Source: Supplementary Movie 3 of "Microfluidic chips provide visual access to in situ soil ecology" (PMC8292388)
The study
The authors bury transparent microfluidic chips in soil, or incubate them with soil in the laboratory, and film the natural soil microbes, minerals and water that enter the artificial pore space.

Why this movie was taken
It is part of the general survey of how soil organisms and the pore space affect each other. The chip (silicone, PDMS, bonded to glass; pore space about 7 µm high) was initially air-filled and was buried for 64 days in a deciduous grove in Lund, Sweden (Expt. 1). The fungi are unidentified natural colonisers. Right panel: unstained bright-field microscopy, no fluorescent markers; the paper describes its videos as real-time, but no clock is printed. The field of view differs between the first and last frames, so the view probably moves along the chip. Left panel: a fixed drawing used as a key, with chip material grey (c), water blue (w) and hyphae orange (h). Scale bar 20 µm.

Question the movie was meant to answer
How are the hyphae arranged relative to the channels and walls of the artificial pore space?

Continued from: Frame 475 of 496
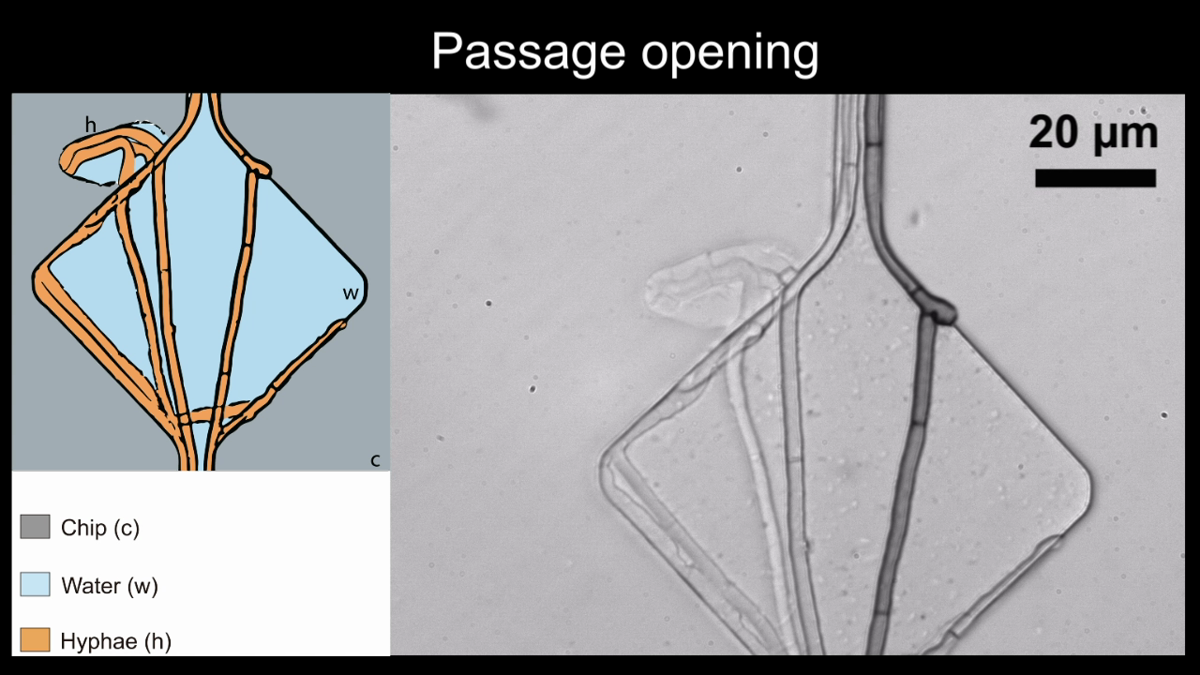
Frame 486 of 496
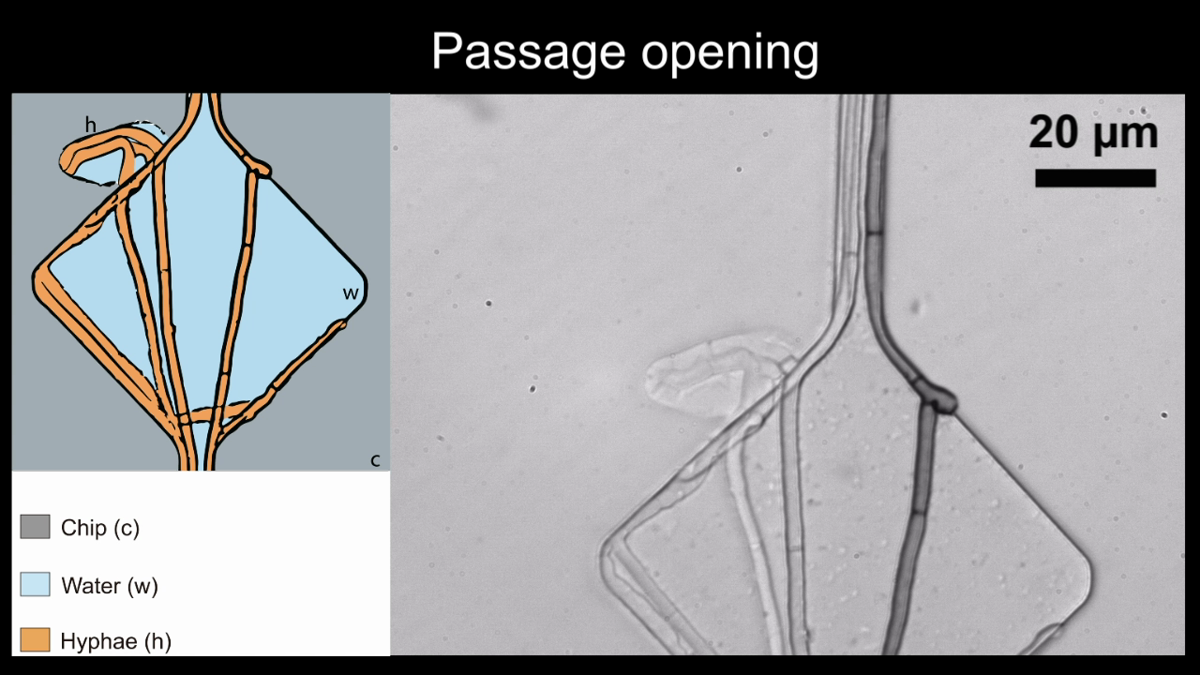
The hyphal network did not visibly grow or rearrange. The view moved about 15 µm further along the passage with a brief pause, and the folded tube outside the chamber, the hyphae and the specks travelled together, so no water flow is resolved.

The passage now shows about 30 µm of its straight part, and the dark hypha and the pale strips stay parallel throughout, without crossing to the other side or visibly branching. This repeats the order of the first channel and again fits confinement. The inner pale strip's septum lies about 3 µm from the level of the dark hypha's, but the chamber septa nearby are offset by about 6 µm, so alignment says little about whether they are one fungus.

At the knob, a compact dark patch sits at the inner angle of the bend, probably folded or thickened wall, and the thinner line beside it still crosses the full width of the hypha that comes from the chamber. The patch therefore does not remove the case for a septum at this junction.

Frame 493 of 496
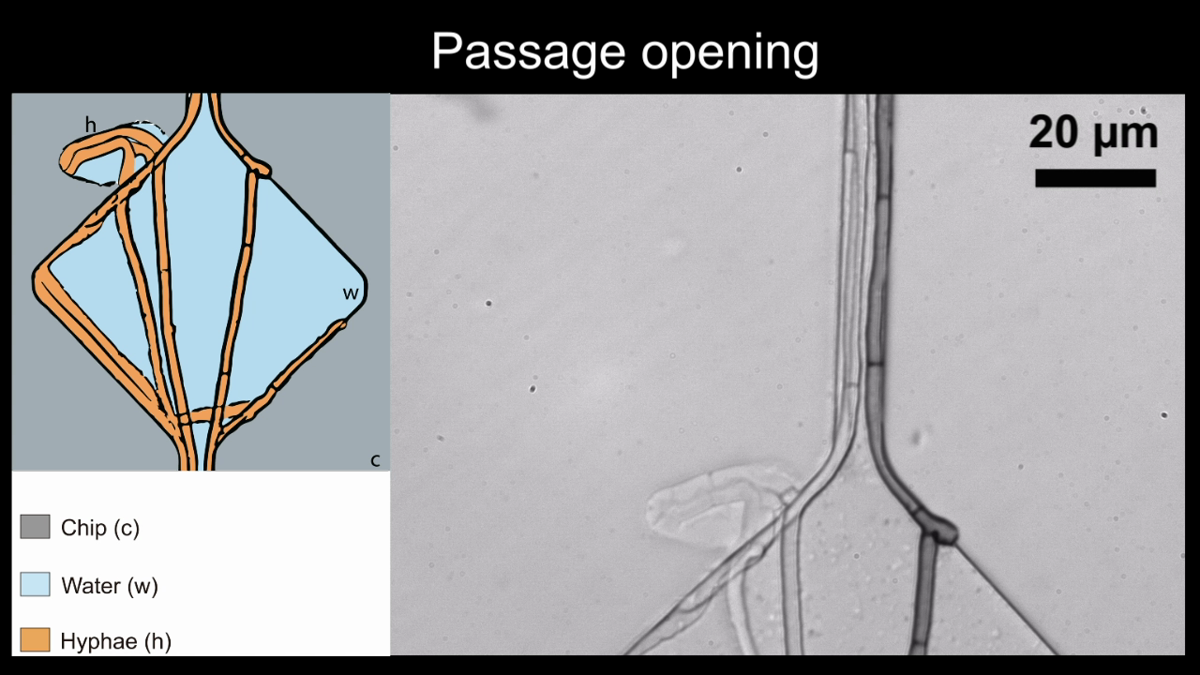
The hyphal network did not visibly grow or rearrange. The view moved about 22 µm further along the passage, fastest at the end, and the hyphae, the folded tube outside the chamber and the chamber specks travelled together, so no water flow is resolved.

About 50 µm of the straight passage is now visible, and the dark hypha and pale tubes stay lengthwise through it, with no branch crossing. The dark hypha shows another septum about 28 µm beyond the last, so its compartments keep their length in narrow channels, open chamber and beyond the bend.

The pale side shows several lengthwise lines and a new cross-line about 39 µm beyond its earlier septum. The earlier septum spans the inner strip, whereas the new one starts at the outer wall and spans the outer strip. The two cross-lines therefore probably belong to two neighbouring tubes, each about 2–2.5 µm wide and partly overlapping in this view. That supports two pale tubes sharing this side with the dark hypha, packed three to a passage about 9 µm wide. The new line lies nearly 8 µm from the level of the dark hypha's septum, so the septa of neighbouring tubes are not in register here.

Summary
Soil fungi extend at their tips and leave fixed, walled tubes behind, so this network records earlier growth through the pore. The movie is a survey along that record: from frame 1 to 496 the view travels, but no hypha visibly grows, branches or streams, and no water flow is resolved. If it is real time, it is too short to test growth. The only motion seen is irregular jostling of a few loose particles in the funnel (frames 1–25), which shows liquid water there.

In frames 1–40, a dark hypha bends out of a funnel into a channel roughly 10 µm wide, where mineral grains lodge among the hyphae. Through frames 40–232 it holds one wall while paler septate tubes run beside it. In frames 263–385 the bundle fans out into a diamond-shaped chamber: some tubes cross the water, others follow walls, and one ends bluntly before a corner. At the far side, a folded tube lies outside the moulded wall within a broader envelope. In frames 464–493 the next passage gathers the tubes back into parallel order.

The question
The movie answers this clearly for arrangement, but only partly for passage opening. In narrow channels, hyphae run lengthwise along and beside the walls (frames 40 and 493). In the chamber, the dark hypha and two pale tubes cross open water, while others line the walls; pale tubes round one corner, but the opposite wall-following tube stops short (frames 278 and 385). At least one tube appears to pass beyond the moulded wall, probably into a silicone–glass gap (frames 385 and 493). One crossing tube seems both to enter the next passage and to reach the base of this gap, but which tubes feed the fold is unresolved. The authors describe hyphae breaking through the border, and other fungi do break the silicone–glass bond in similar chips (PMC8163874, PMC11684722). The opening was not filmed here, so active prying and use of an existing gap both remain possible.

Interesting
1. The dark hypha swells and bends or branches where it meets walls (frames 1 and 385). In Neurospora, tips that hit a wall nearly head-on split or branch (PMC6613077), so blocked tips may have restarted sideways here. I am moderately confident of the association, but not of the cause. Time-lapse of tips reaching walls of different stiffness would test it.

2. The dark hypha's septa are mostly about 26–32 µm apart in channels and open chamber alike (frames 278, 385 and 493), with shorter intervals near the funnel and around the knob, where a probable extra septum lies at the junction. Compartment length may be set internally rather than by confinement. I am fairly confident of the spacing, but few compartments were measured. Wall staining across channel widths, with nuclear labelling, would test this.

3. Dark and pale tubes share channels (frames 40 and 493). The dark hypha's interior stays about a quarter to a third darker than the background at every focus, so it probably holds pigment or dense contents. A paler tube appears to branch from it at the chamber mouth (frame 278), so one fungus may form both kinds, although different species are not excluded. Septum alignment does not settle identity. Tracing connections in three dimensions, viability staining, pigment spectroscopy and sequencing of single hyphae would separate these options.

